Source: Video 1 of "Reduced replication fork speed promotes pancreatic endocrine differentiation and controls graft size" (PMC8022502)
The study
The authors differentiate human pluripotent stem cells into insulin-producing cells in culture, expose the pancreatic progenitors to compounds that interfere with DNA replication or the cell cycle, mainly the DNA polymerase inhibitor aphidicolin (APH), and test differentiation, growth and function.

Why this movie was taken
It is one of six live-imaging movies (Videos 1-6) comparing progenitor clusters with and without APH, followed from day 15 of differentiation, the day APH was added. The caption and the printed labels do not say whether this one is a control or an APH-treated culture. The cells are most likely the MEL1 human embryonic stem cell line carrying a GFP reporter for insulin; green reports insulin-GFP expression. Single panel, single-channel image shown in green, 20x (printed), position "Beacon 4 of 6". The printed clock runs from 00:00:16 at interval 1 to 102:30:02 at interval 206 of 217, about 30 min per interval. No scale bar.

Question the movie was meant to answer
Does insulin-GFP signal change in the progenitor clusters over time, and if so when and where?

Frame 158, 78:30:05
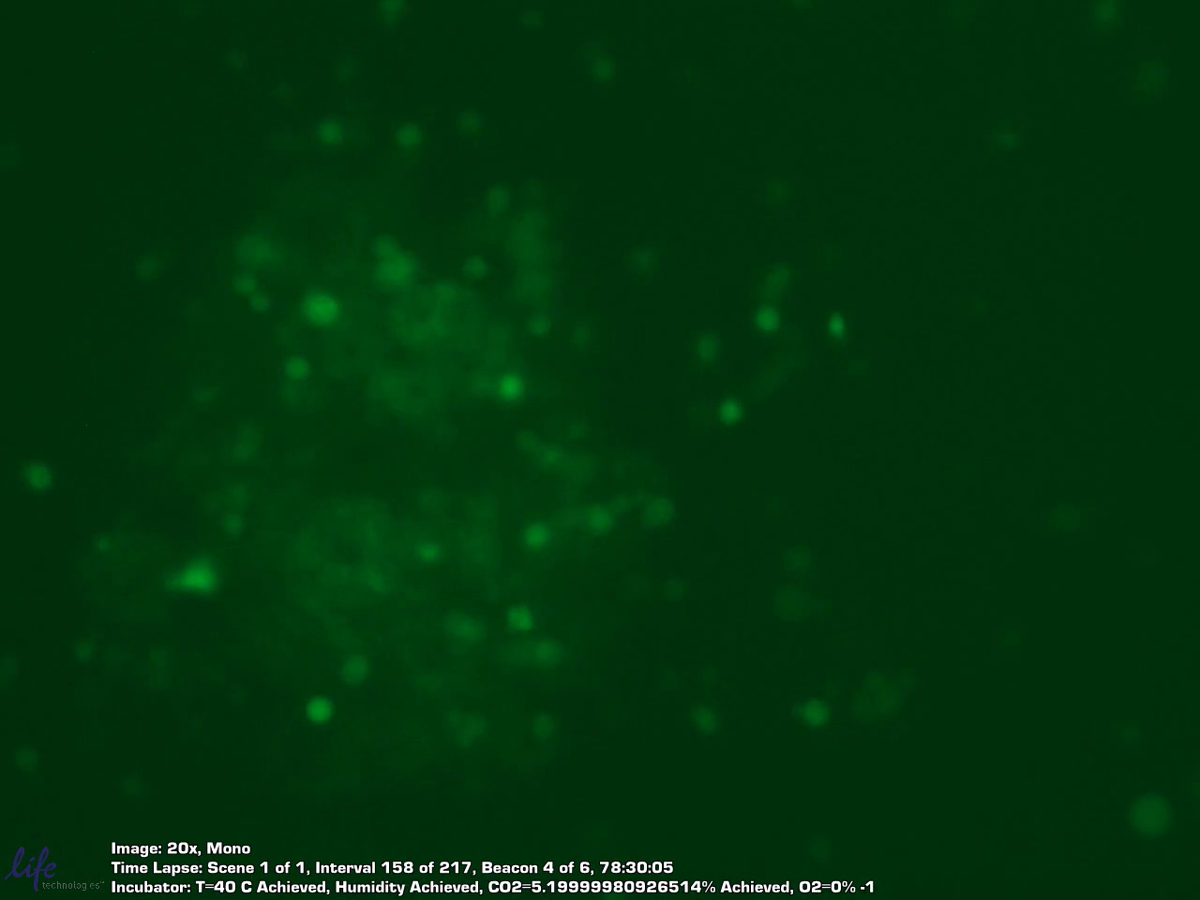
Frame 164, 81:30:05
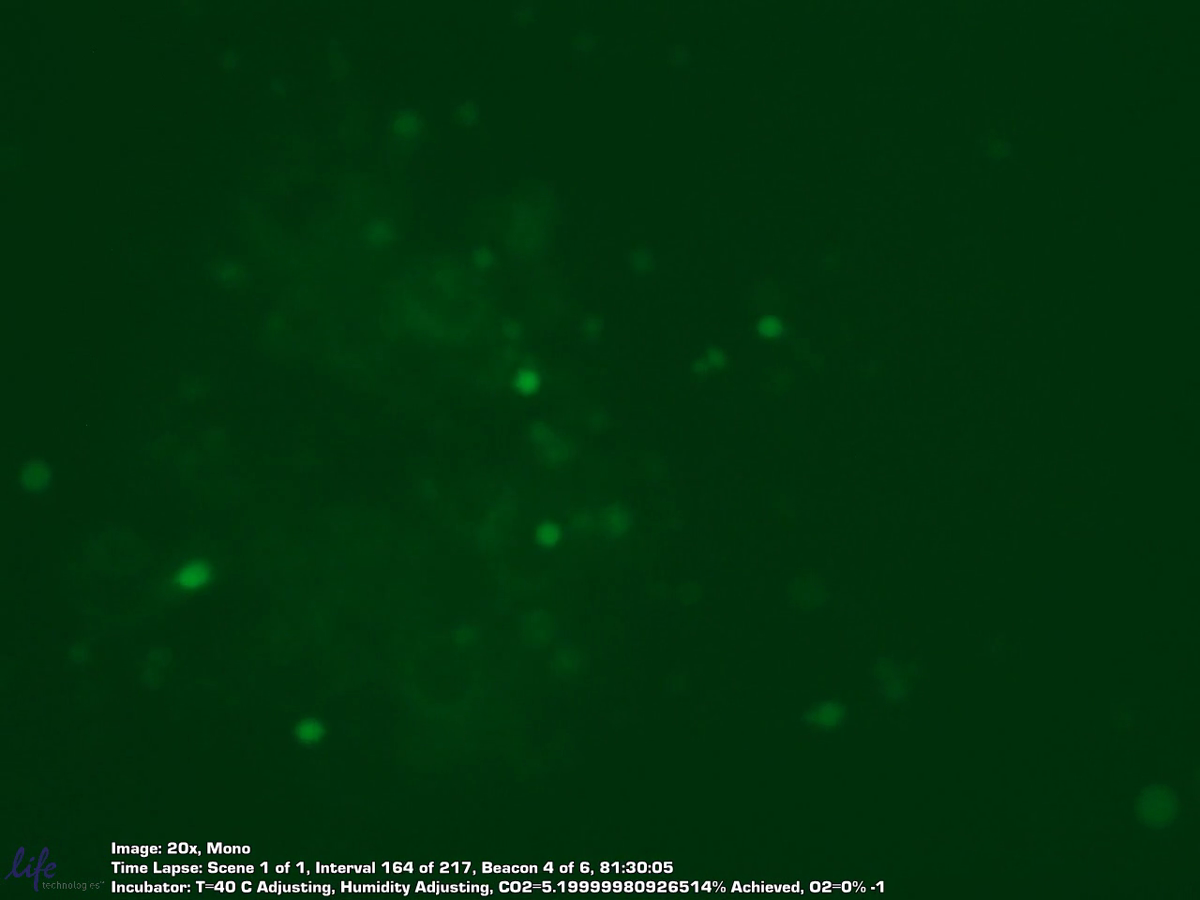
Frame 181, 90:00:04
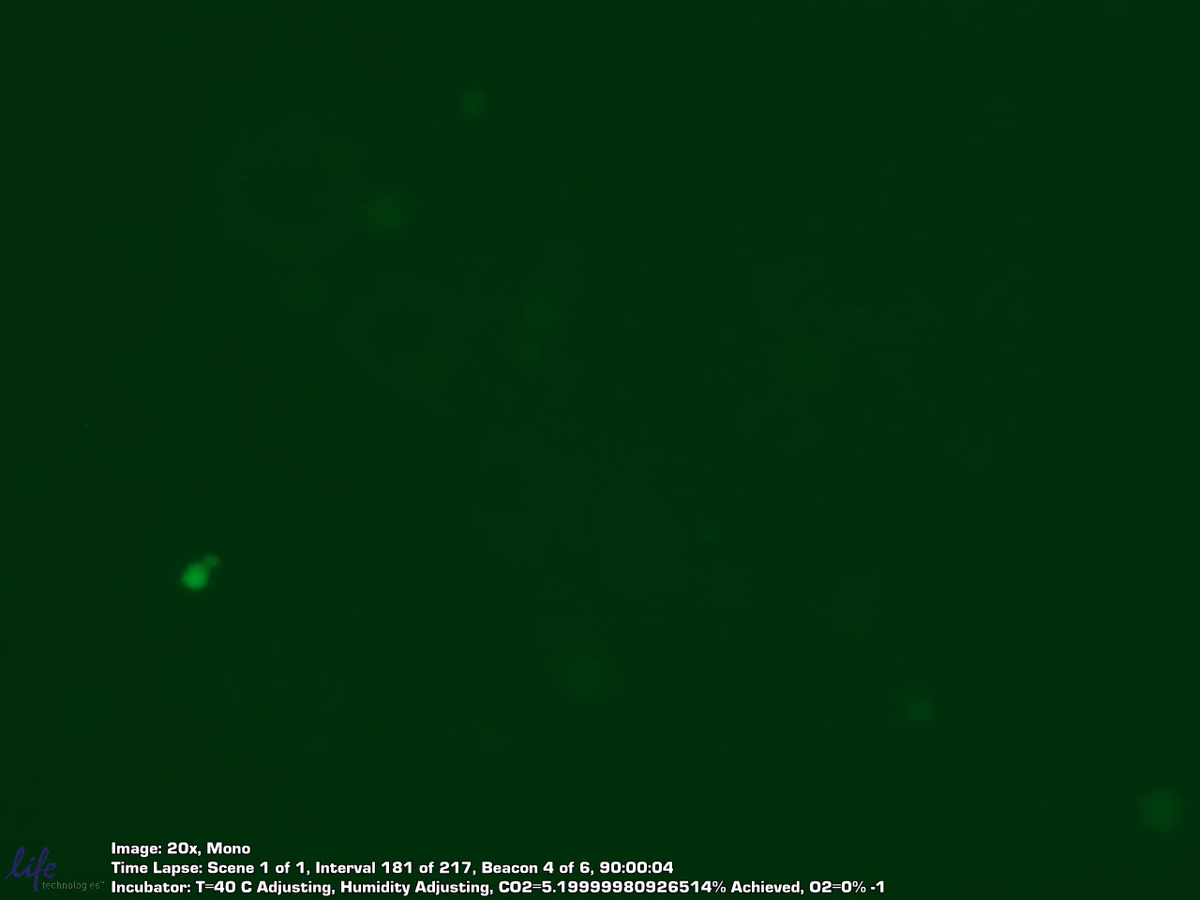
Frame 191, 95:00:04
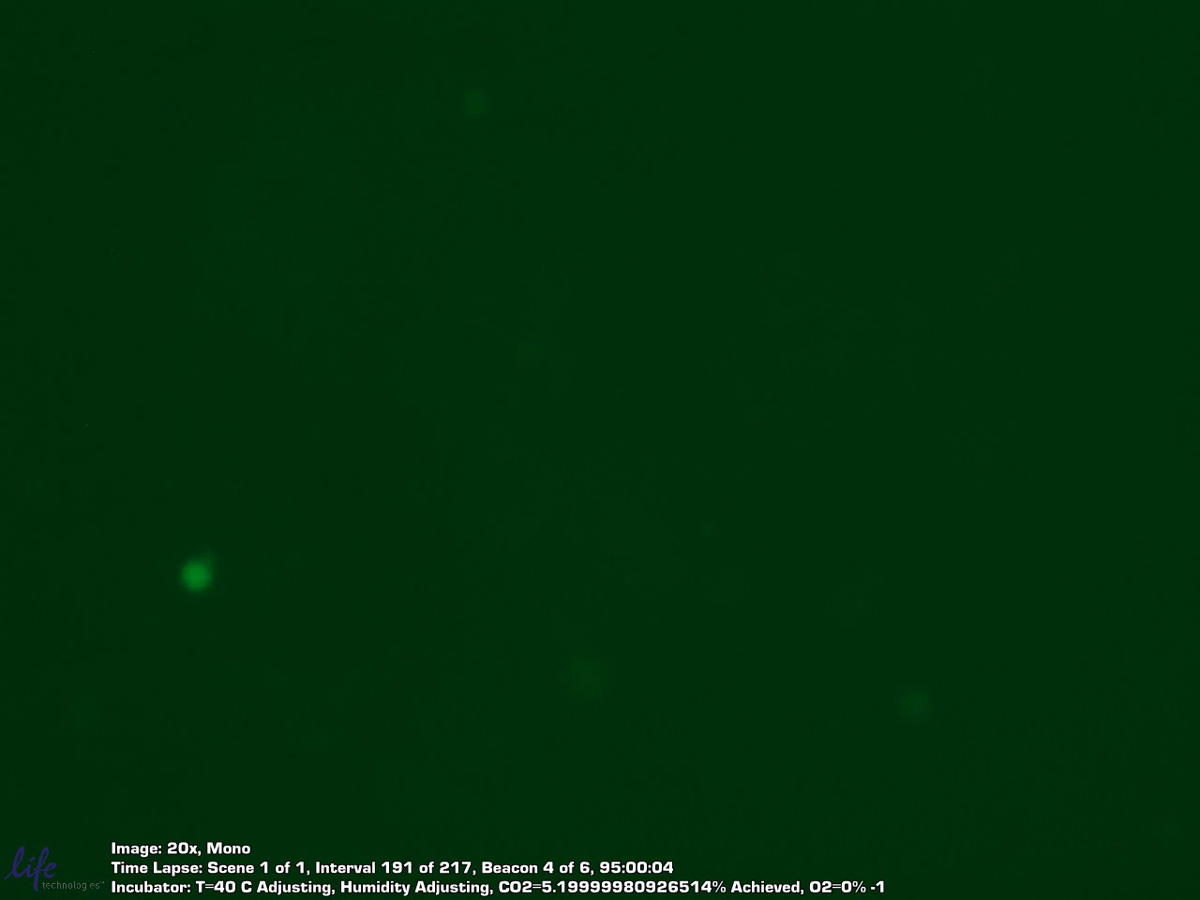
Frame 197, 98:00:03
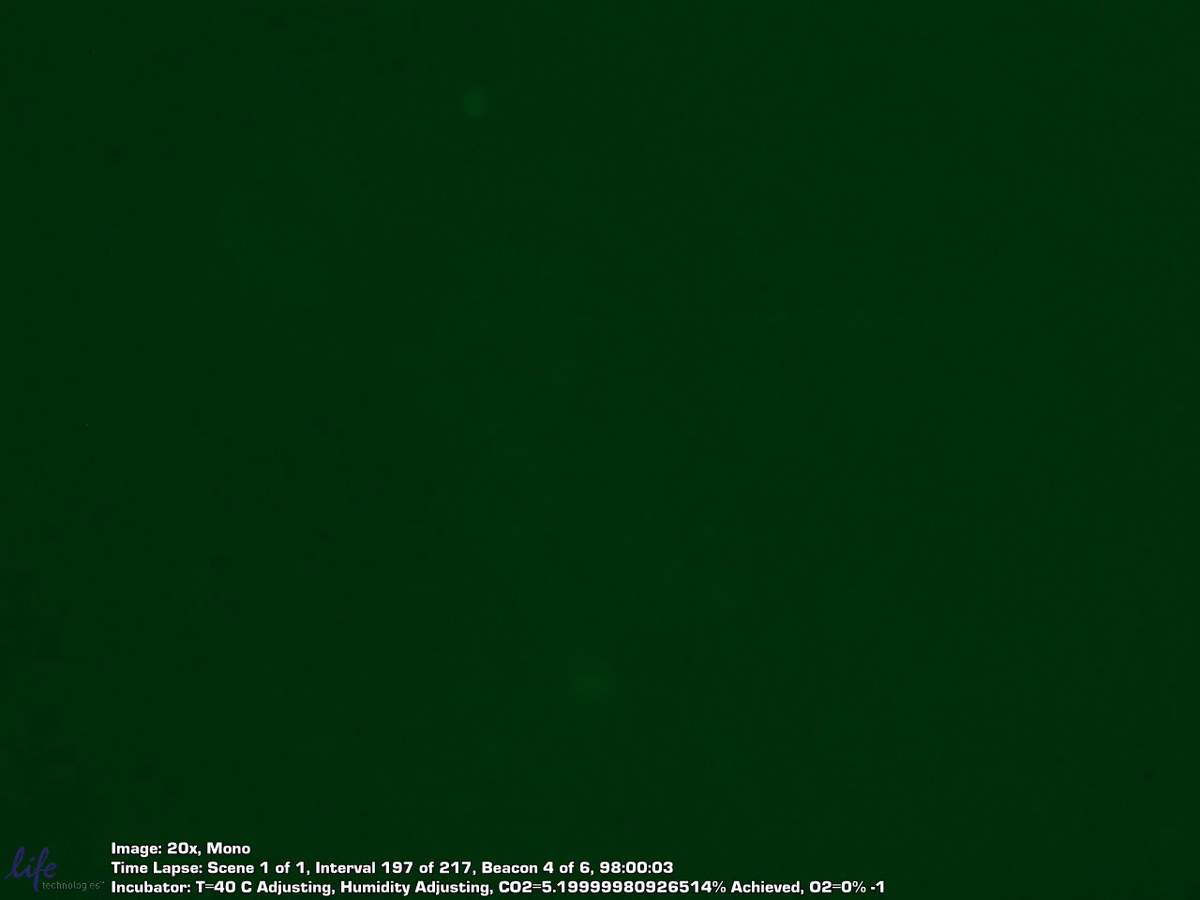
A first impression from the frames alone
Cells broaden while keeping most of their GFP, then lose it within about half an hour to an hour. Seen: one cell is visibly larger at 84.5 h than at 81.5-82 h and is lost later. The last survivor is broader at 95 h and gone at 96.5 h, and the notes place its loss between 95.5 and 96 h. The notes record the same order in two others, with swollen periods from under an hour to about 4.5 h. Established: GFP lasts many hours, so promoter shutdown cannot remove it this fast, and soluble GFP escapes when the membrane ruptures. Inference: a shared swelling-then-rupture death with variable delay, unlike the shrinkage typical of early apoptosis.

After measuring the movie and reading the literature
Some dying insulin-reporter cells balloon before losing GFP
Late in these movies, 20 of 46 measurable insulin-reporter cells that abruptly lost their green protein were clearly enlarged just before, as expected of cells bursting in a failing culture, although no test of membrane rupture was made.

No viability dye, z-stack or death marker exists for these movies, so membrane rupture and its pathway remain untested. What can be tested is whether cells enlarge before they lose GFP.

The tissue brightens for about 66 hours and then goes dark. Of the four cells named by the first reader, all kept most of their GFP until a loss taking one to three frames, three enlarged by more than 15% in radius, and two did so with no softening of the edge. The mid-flank cell is the best case: radius 10.8 to 15.6 pixels over nine frames, total GFP within 9%, edge unchanged, then gone in one interval. The lowest cell swelled and then dimmed in place. The last survivor swelled modestly with some blur, and was lost between 95.5 and 96 h. The lower-flank cell mainly blurred and does not count as swelling.

Across six movies, 46 of 262 fitted tracks had an abrupt loss and good fits. Twenty of 46 were more than 15% larger just before loss, against 5 of 46 in an earlier window of the same tracks; 15 of the 20 showed little change in blur, and 13 stayed large for at least two frames. Video 5 gave none of eight. The other 26 cells showed no clear swelling, so this is a common ending, not a shared one. The retained GFP figure (median 87%, then 4%) is partly set by the filter.

The best reading for the swollen cells is ballooning and then membrane failure with escape of soluble GFP. Promoter shut-off is too slow, and defocus should soften edges. Floating away is less likely because swelling comes first, but the ghost test was weak. The reader's contrast with apoptosis is not supported: all three cells followed backwards had become round hours earlier, and late apoptotic cells in culture are known to balloon and lyse (PMC5216131). Primary lytic death is nearly as likely.

The setting makes it ordinary. All six positions lose almost all GFP. Methods describe three days at 37 C; the files run 108 h and print "T=40 C", perhaps only a set point. Why the culture failed is unknown.

The passages and Figure 2M examined use the videos only for GFP onset and brightness. What is new is only the cell type and timing. The practical point is a caution: late GFP loss here is better read as probable cell death than as loss of insulin expression.

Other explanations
1. Defocus on lifting: contributes to the survivor and the lower-flank cell (blur rises) and possibly to the 5/20 swollen cells with blur change of 1 px or more. Against it as sole cause: constant blur in the mid-flank cell and 15/20, and steady neighbours. No z-stack. Sole cause 0.07.
2. Detachment and floating off: for it, one-frame disappearance and the weak ghost test. Against it: enlargement first, in-place dimming of the lowest cell, no other bright object in the frame once the survivor has gone. A cell leaving the focal plane entirely is not excluded, particularly for the 26/46 without swelling. Sole cause in the swollen cells 0.08.
3. Primary necrosis, necroptosis, pyroptosis or ferroptosis without earlier apoptosis: same ending, equally untested; 0.40.
4. GFP quenching inside an intact swollen cell: untested; 0.05.
5. Bleaching or promoter shut-off: too abrupt and asynchronous; <0.02.
6. Video compression: late frame differences are very small (0.05-0.1), so timing may be off by a frame; unlikely to create enlargement in five movies; <0.03.
7. Fit noise or selection: 5/46 exceed 15% in the control window, so some of the 20 will be noise; the paired difference remains (p = 0.002).

Cause of culture failure (inference): heat, drying, light or no feeding. Frames print "T=40 C", Methods say 37 C for 3 days. The print may be only a chamber set point; overheating is not shown.

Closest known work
Nearest, PMC5216131 (opened, keyword passages): apoptotic cells bleb, then balloon and lyse as secondary necrosis through caspase-3-cleaved DFNA5/GSDME, by time-lapse and LDH. Same: swelling then release of contents. Differs: macrophages and 293T, defined triggers, death assays.
PMC8720079 (opened, keyword passages): GSDME and dextran influx/efflux in apoptosis-driven secondary necrosis of L929 cells. Same: content release late in death. Differs: cells, trigger, probes.
By title or abstract only: PMC12779560 (ballooning and rupture in necroptosis), PMC6203740 (DAMP release in necroptosis), PMC3083409 (drug-induced swelling and rapid membrane failure).
What is left as new: only the cell type and the timing (swollen 0.5-4.5 h with GFP retained in insulin-reporter cells). Searches for INS-GFP or stem-cell-derived beta-cell death time-lapse found no match, which is limited evidence.

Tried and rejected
- Thresholded area depends on brightness; replaced by disc-plus-blur fits.
- A blob script failed and a batch fit returned nothing; replaced by a faster model.
- A loose filter gave 123 tracks including crowded cells; tightened to 46. Cut-offs were mine and were not varied systematically. The strict list misses some visible cases, e.g. Video 3 cell (702,310), R 12.4 to 20.8.
- Ghost test: weak; not used as proof of lysis in place.
- Universal swelling: rejected (26/46).
- Control versus APH comparison: not attempted, no video-to-condition key found.
- Backward history: only three cells followed.

